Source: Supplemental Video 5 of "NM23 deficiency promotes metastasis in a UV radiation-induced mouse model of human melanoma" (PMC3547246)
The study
The authors cross mice lacking one copy of the nm23-m1 and nm23-m2 genes ([m1m2]+/-) with HGF-overexpressing mice (HGF+), which develop melanoma after neonatal UV exposure. They compare tumours, and cell lines made from back skin melanomas, with and without the nm23 deletion.

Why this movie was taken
It is one of six scratch-wound movies, apparently one per cell line (HGF+: A-T1, A-T2, A-T3; HGF+ x [m1m2]+/-: B-T2, B-T5, B-T6). The file carries no label; by file order this is probably B-T5, from an HGF+ x [m1m2]+/- tumour, but this is not confirmed. A confluent layer was kept 24 h without serum, scratched with a 200 µl pipette tip and washed. Single panel, greyscale transmitted light, no fluorescent marker. Images were taken every 30 min over about 24 h (48 frames). No clock or scale bar is printed.

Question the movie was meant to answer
How do the cells at the edges of the scratch behave over a day, how do they move (as single cells or as a sheet), and how does the open area change, if at all?

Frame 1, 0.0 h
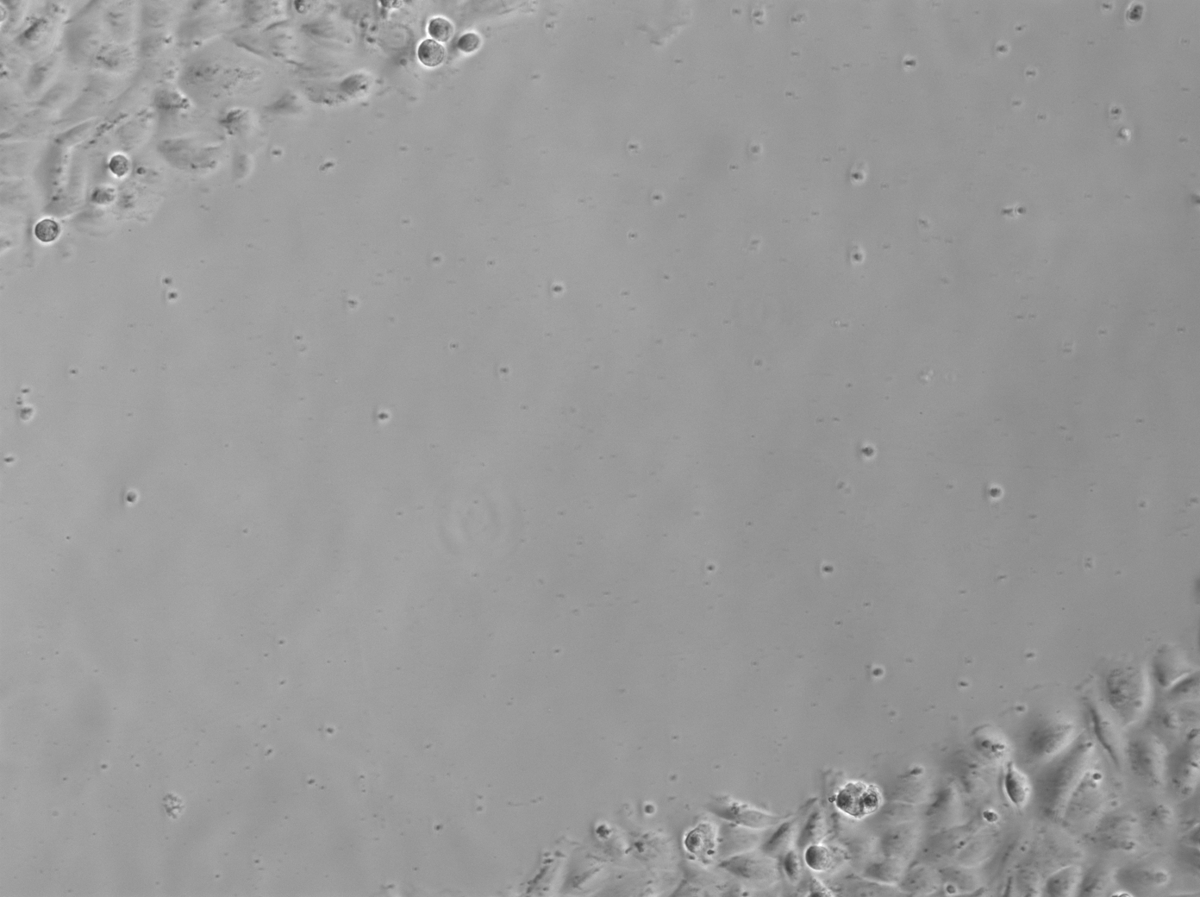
These are mouse melanoma cells with an HGF transgene, grown as a confluent layer and cut to give the cells along the scratch a free edge. HGF activates the Met receptor, which in many cell types drives actin-based protrusion, loosening of cell contacts and scattering. If this is B-T5, as file order suggests, the cells also come from a tumour lacking one copy each of nm23-m1 and nm23-m2. These encode nucleoside diphosphate kinases, and NM23 loss has been linked to motility and metastasis in other work. The scratch tests whether edge cells polarise, extend lamellipodia and crawl into the gap, and whether they stay attached to neighbours. The 24 h without serum should limit division, so early closure would mostly report migration.

At this point the cells have barely responded. Both margins hold flattened, polygonal to spindle-shaped cells packed against one another, and the wide gap between them contains no spread cells, only small particles. Edge cells show no broad lamellipodia and no shared orientation toward the gap. A few round, refractile cells sit on or beside the margins; they are probably detached or injured by the tip, though mitotic rounding could explain some. The clustered, granular one at the lower margin looks more like dying cells.

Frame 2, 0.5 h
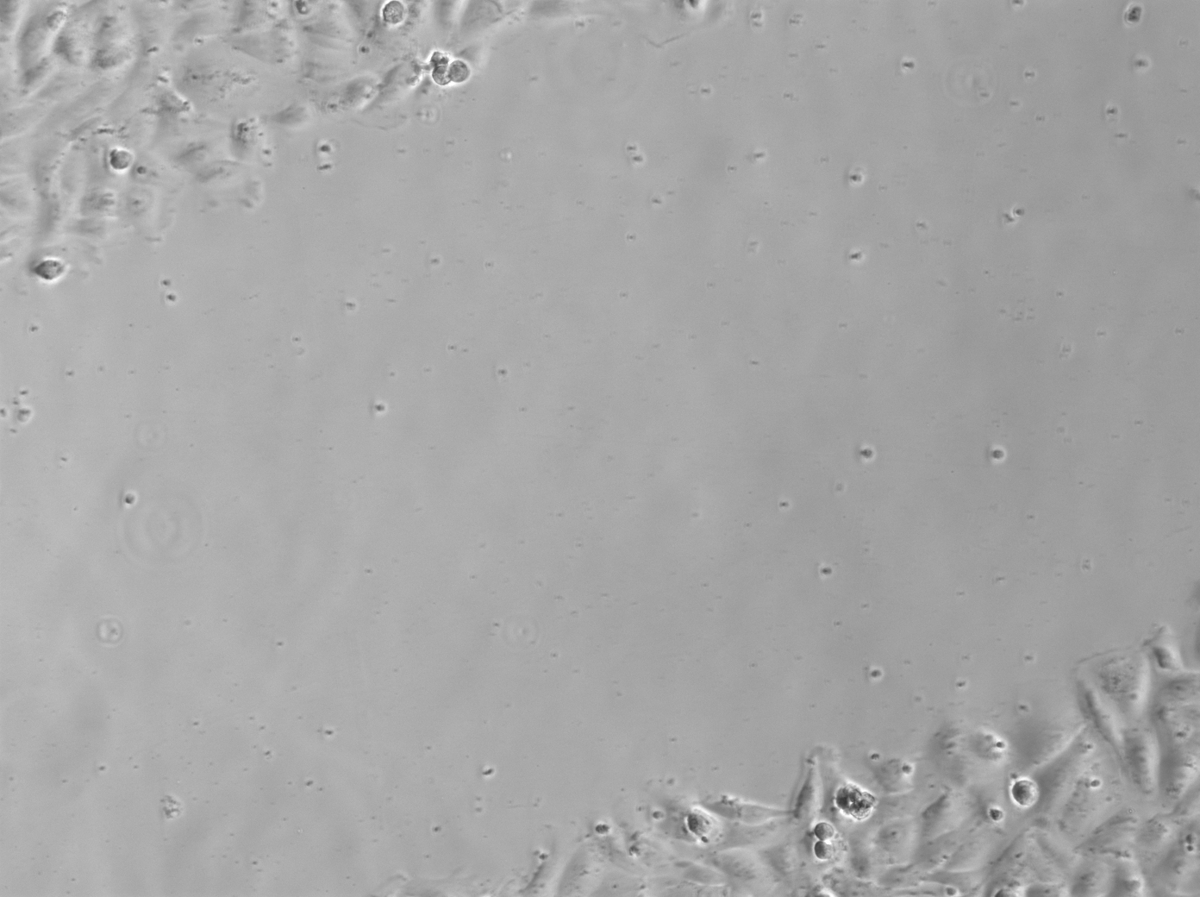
The edge cells are starting to polarise toward the free space, within half an hour. On the lower margin a cell has spread a thin, wide front with a crisp outer rim, and a spindle-shaped neighbour of the granular cluster now points into the gap behind a small veil of membrane. These look like lamellipodia, so the earlier absence of broad ones no longer holds. Branched actin pushed by Rac and Arp2/3 is the usual engine. HGF–Met signalling may feed it here, but loss of neighbour contact could be enough. Cell bodies have barely advanced and most still touch their neighbours, so this is protrusion before migration, and the gap is essentially unchanged.

Behind this margin a spindle-shaped cell has rounded up, either entering mitosis or losing adhesion; one frame cannot decide. The clustered cell remains granular and shrunken, which supports the reading of dying cells.

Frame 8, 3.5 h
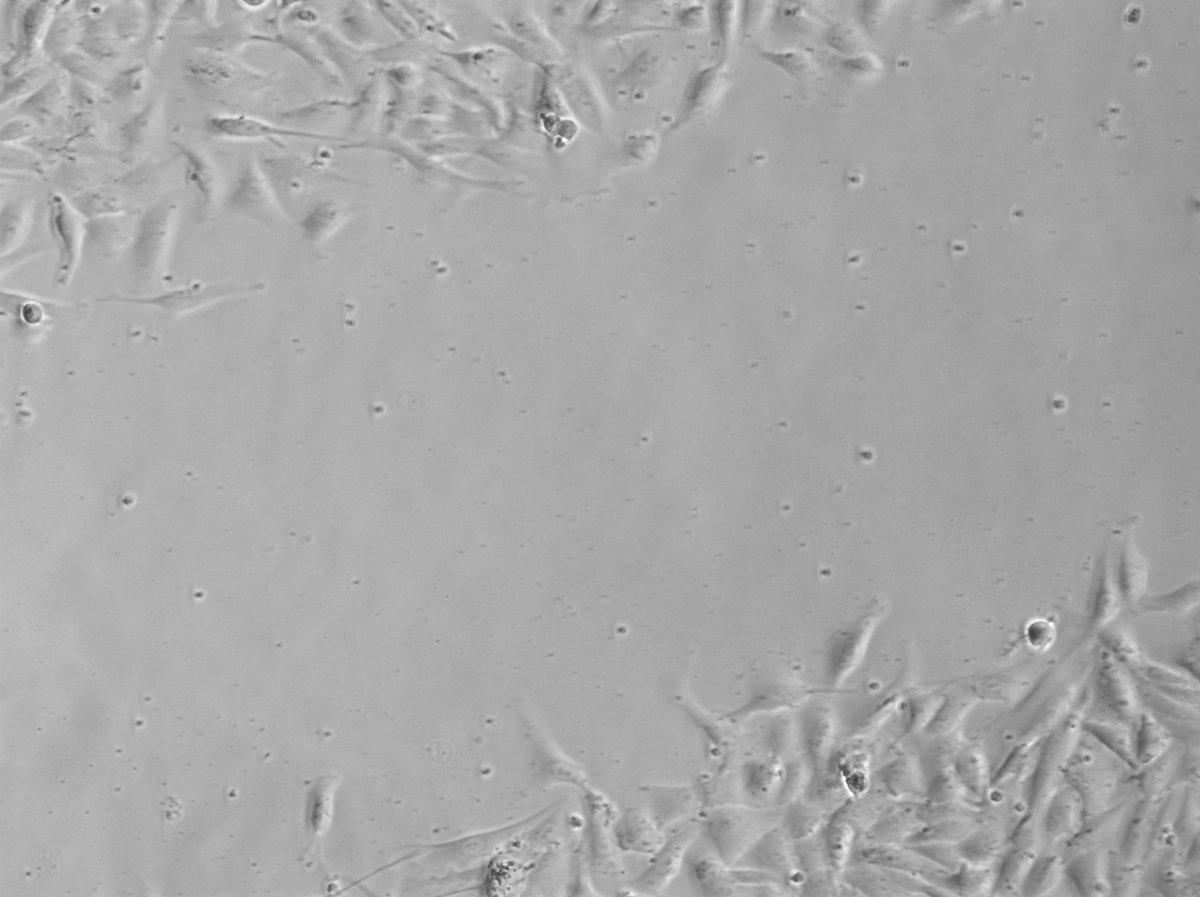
The edge cells have gone from protruding to crawling: both fronts have advanced and the gap is narrowing, though still wide open. The cells elongate, many pointing into the space, and the margins become ragged as individuals outrun their neighbours. On the lower margin a triangular cell pulled free between 2.5 and 3 h, and another separated at the margin's far end; beside the upper margin a bipolar cell lies stretched out almost alone. Most others still touch as they advance, so this is a loose stream shedding single cells, not a cohesive sheet. Weak cell–cell adhesion, perhaps loosened further by HGF–Met signalling, would explain it.

The cell that rounded behind the lower margin was in mitosis: it became a touching round pair at 1 h, and the daughters had apparently flattened by 1.5 h. Serum withdrawal has therefore not stopped division, and closure may not report migration alone. A spread front cell there has now rounded too, possibly for another division.

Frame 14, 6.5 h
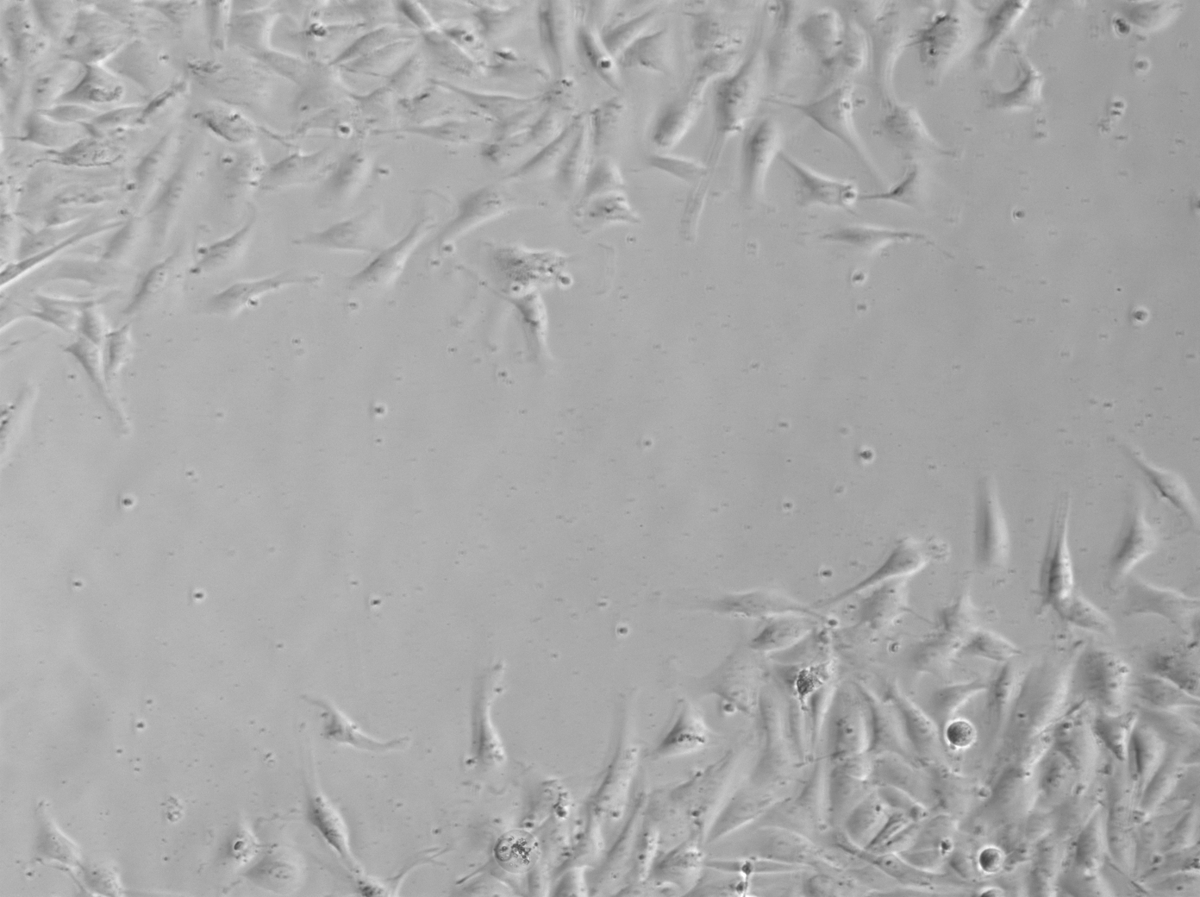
The cells on both margins have kept advancing, and the gap is clearly narrower, mainly because the front is loosening into separate migrating cells. Several elongated, mostly forward-pointing cells now lie ahead of the lower margin, and space has opened between cells along the upper one. Contacts seem transient: the triangular cell that had broken free moved obliquely and has nearly been caught by cells behind it, while the upper bipolar cell drifted along the margin. The free edge therefore probably biases direction outward, with each cell steering itself through its own protrusions and rear retraction.

The rounded front cell did divide: it was a pair at 4 h, and its daughters flattened by 4.5–5 h. One apparently became a solitary leader. An upper-edge cell followed the same course from 5 h, so proliferation is supplying some front cells. Granular clusters have shifted forward too, probably as debris carried, or perhaps engulfed, by living cells.

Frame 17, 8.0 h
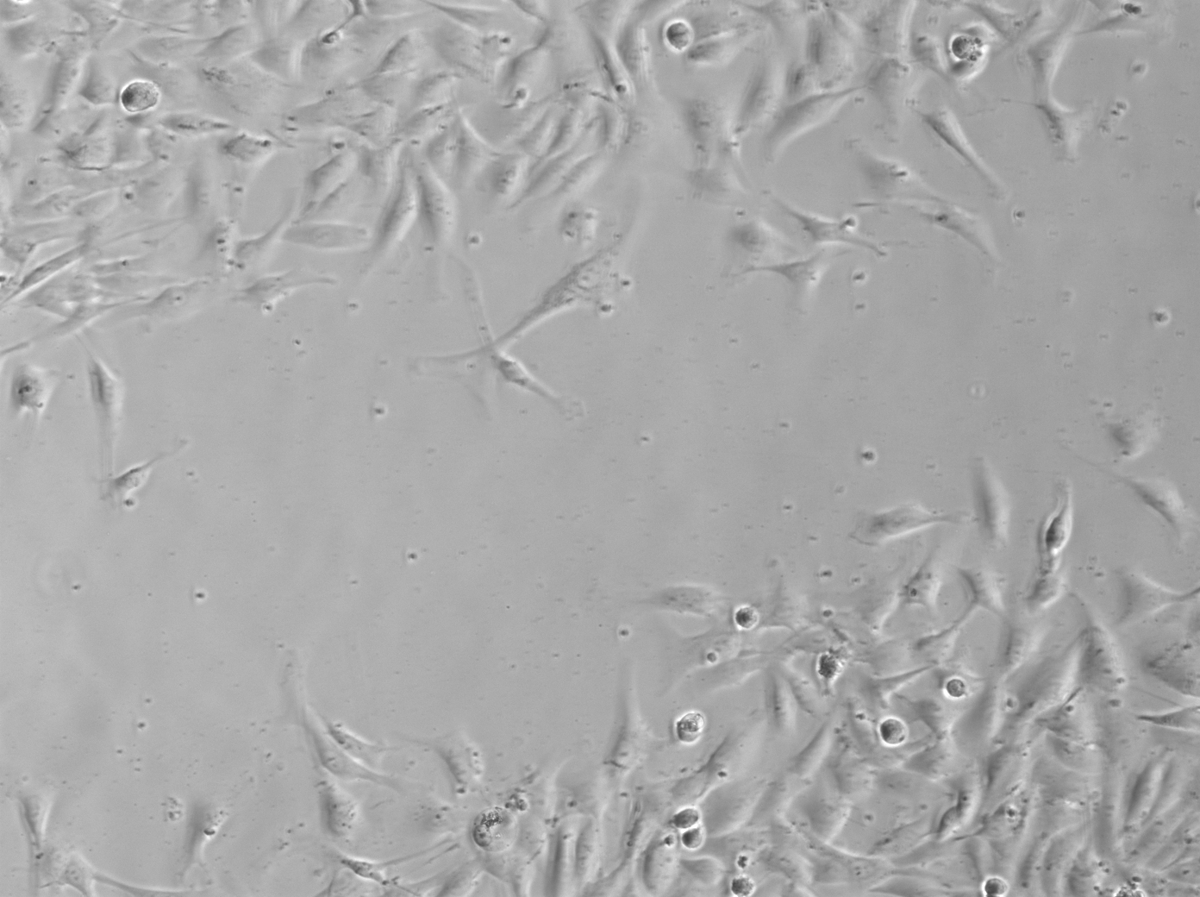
The front cells are now reorienting and exploring as much as advancing, so the gap narrows only modestly. At the lower margin a cell whose broad front faced along the wound became thin by 7 h, then spread at its opposite end, a reversal of polarity; a nearby elongated leader has barely moved. An isolated lower leader shortened and respread beside its neighbours. Rac-driven protrusion probably collapses at one end and restarts at another, which single cells can do easily. Beneath the upper margin, two leaders have stretched and crossed, and another cell has run ahead of its partner.

The granular upper leader elongates and crawls, supporting the idea that living cells carry or engulf debris.

More cells have rounded on both sides. One behind the lower margin became a touching pair by 8 h, confirming another division. A second turned irregular and knobbly at 7 h, with only a small round body obvious there afterwards; this could be division or apoptotic blebbing, so not every rounded cell should be counted as mitotic.

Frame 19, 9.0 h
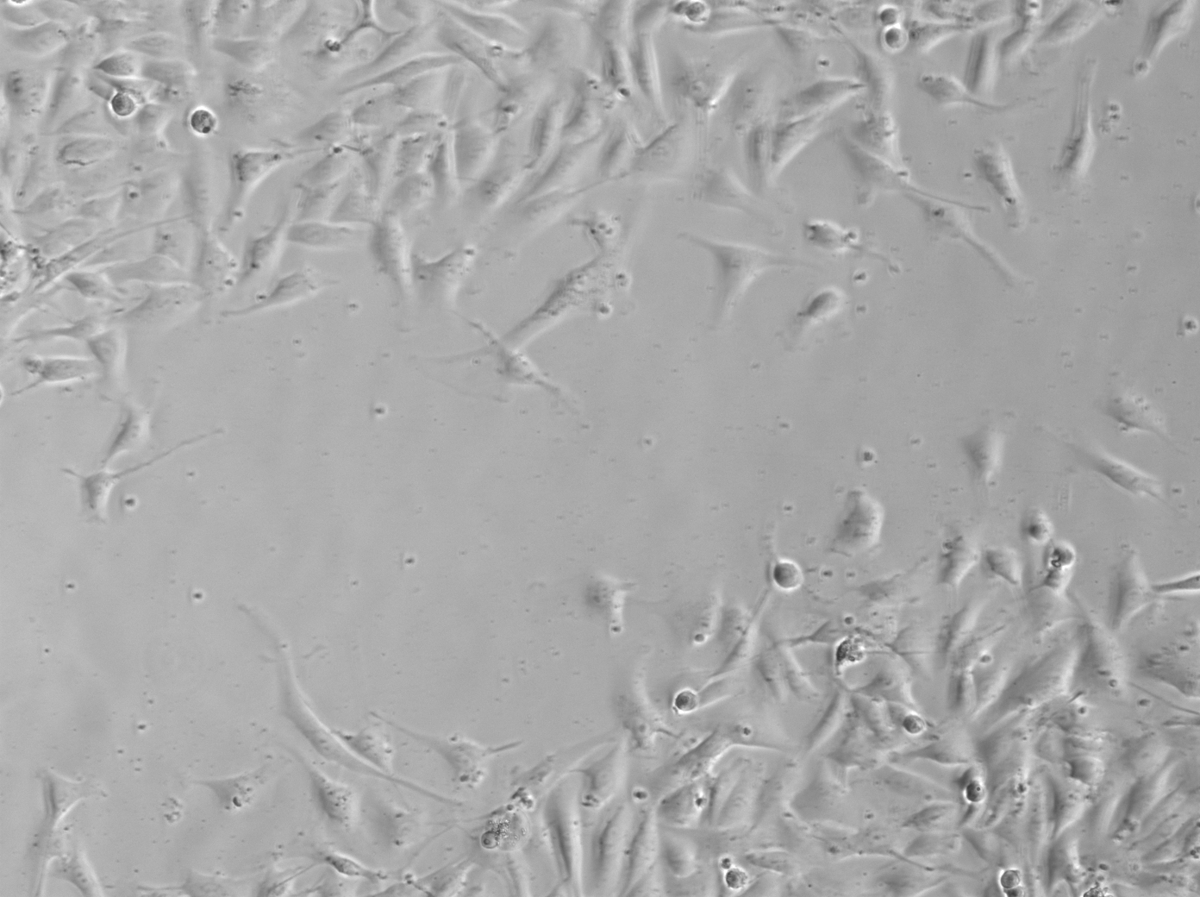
Division is now a prominent part of this response on both sides of the wound, while the separate front cells continue to edge the gap narrower. Rounded cells at both margins became touching pairs by 8.5 h, and another pair appeared at the upper side by 9 h. At the lower front, an elongated cell contracted to a sphere by 8.5 h and left two small bodies by 9 h, probably daughters, though one is knobbly. A nearby spread front cell rounded with thin strands still attached, probably retraction fibres that keep it anchored and may guide respreading. Mitotic rounding briefly removes leaders from migration but then adds cells at the edge.

The long lower leader pushes its front outward faster than it frees its rear, so it stretches; slow adhesion release or weak rear contractility could explain this. Another lower front cell slides along the wound, whereas the crossed upper pair barely moves. Persistence therefore still varies from cell to cell.

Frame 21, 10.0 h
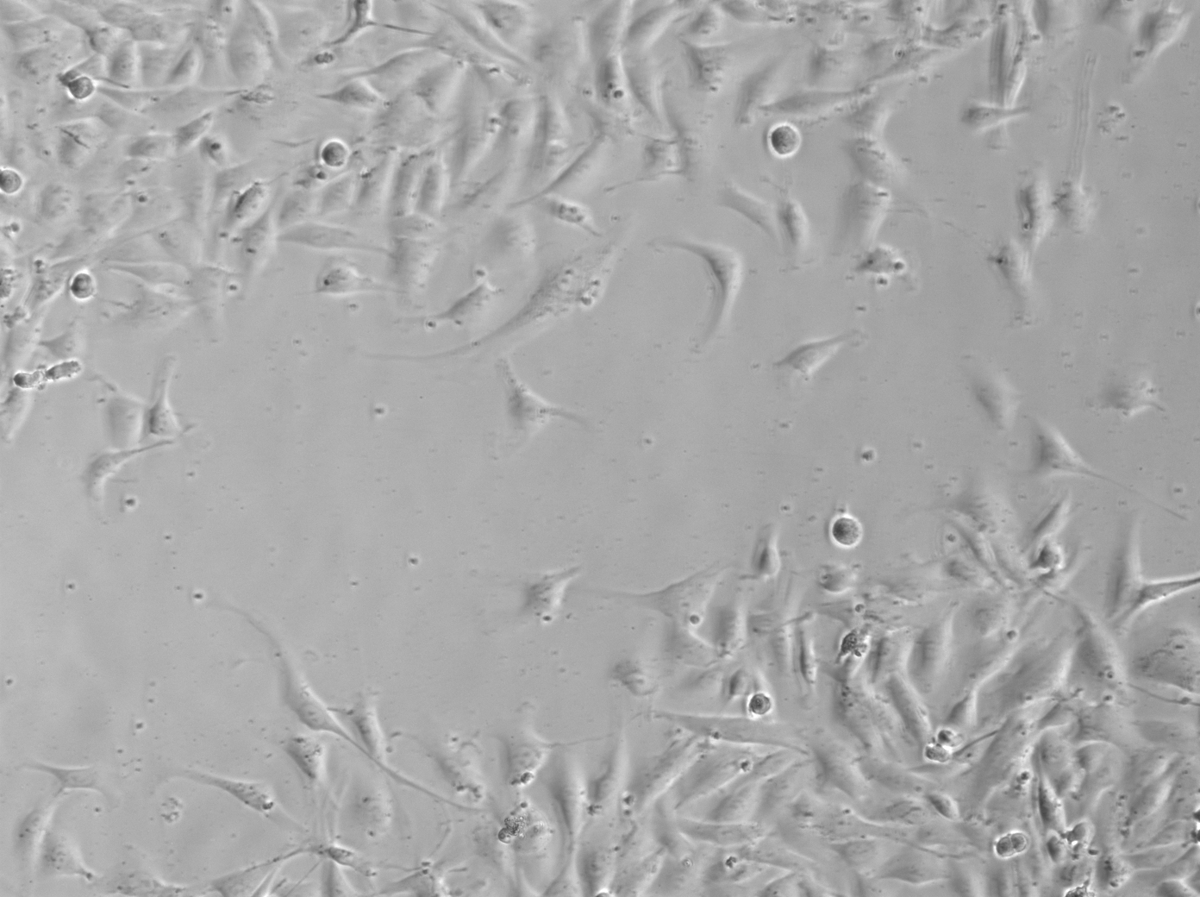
The lower front is cycling quickly between division and migration, and on the side where that margin bulges furthest, leaders from both edges are closing on each other. The anchored round front cell became a pair by 9.5 h, and its probable daughters had separated and begun flattening by 10 h. The two small bodies noted at 9 h have also respread, supporting division despite the knobbly outline. Beside them, a leader extended a long protrusion into the gap at 9.5 h, then was a sphere by 10 h, probably entering mitosis. Dividing cells thus seem to lose their polarity only briefly.

The crossed upper pair has come apart: one cell crawled outward while the granular leader kept a long, thin process. Another upper cell advanced trailing straight strands, probably retraction fibres from adhesions that released late. The long lower leader has nearly stalled with its rear still attached. The gap remains wide open on that leader's side, so closure is uneven, driven by individual cells.

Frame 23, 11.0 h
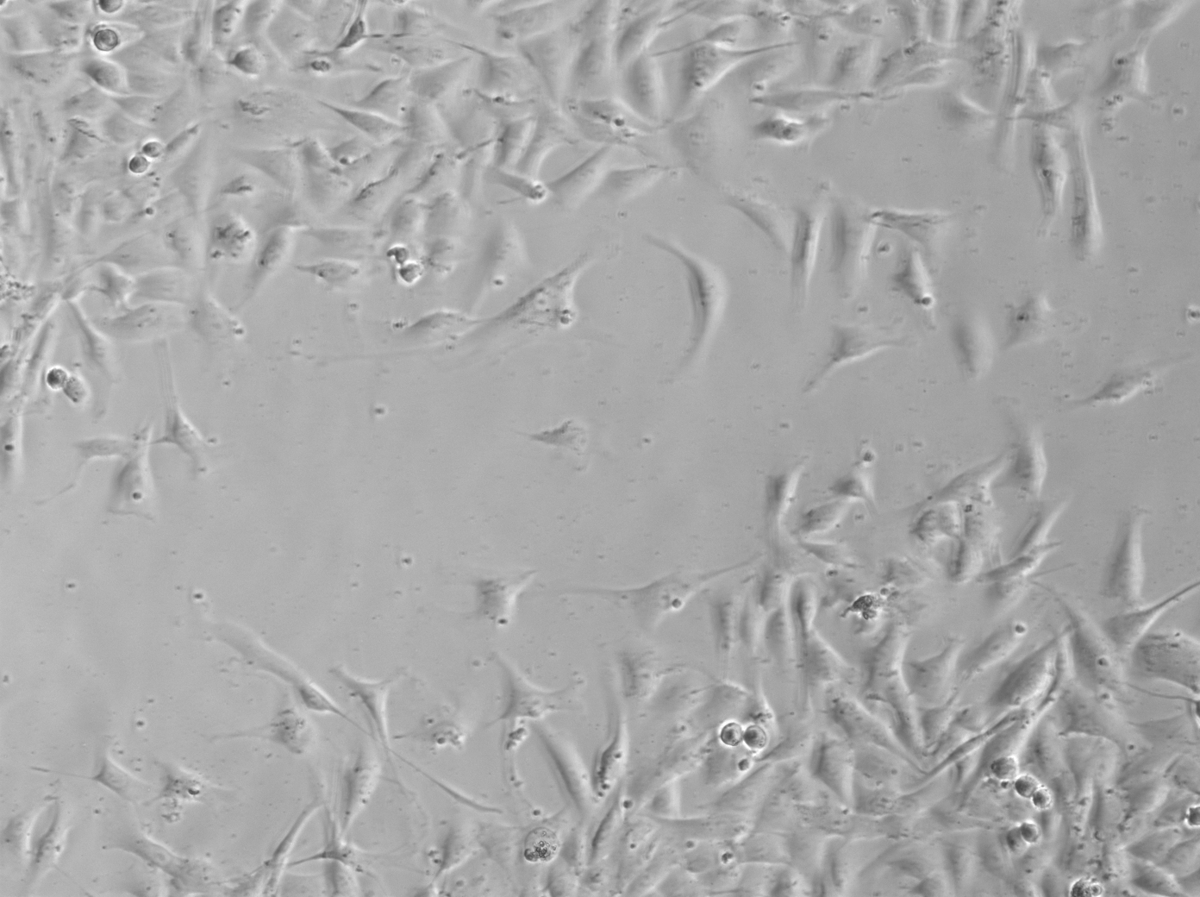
Division now changes the make-up of the front faster than crawling moves it. The lower leader that had rounded after extending a long protrusion was indeed in mitosis: it became a pair by 10.5 h, and its probable daughters have spread by 11 h. A rounded upper-side cell split and began respreading on the same schedule. Cells behind both margins rounded by 10.5 h and are touching pairs now, so divisions are spread through the layer and not confined to leaders.

Migration remains individual and only partly outward. Where the margins are nearest, one upper cell crawled into the gap while another lone cell moved back toward the upper margin, and a triangular one closed on the lower front. The isolated upper leader advanced a little but shrank its spread area, probably through retraction with little new protrusion. The long lower leader broadened its front without advancing. The gap has therefore narrowed only slightly, and remains open throughout.

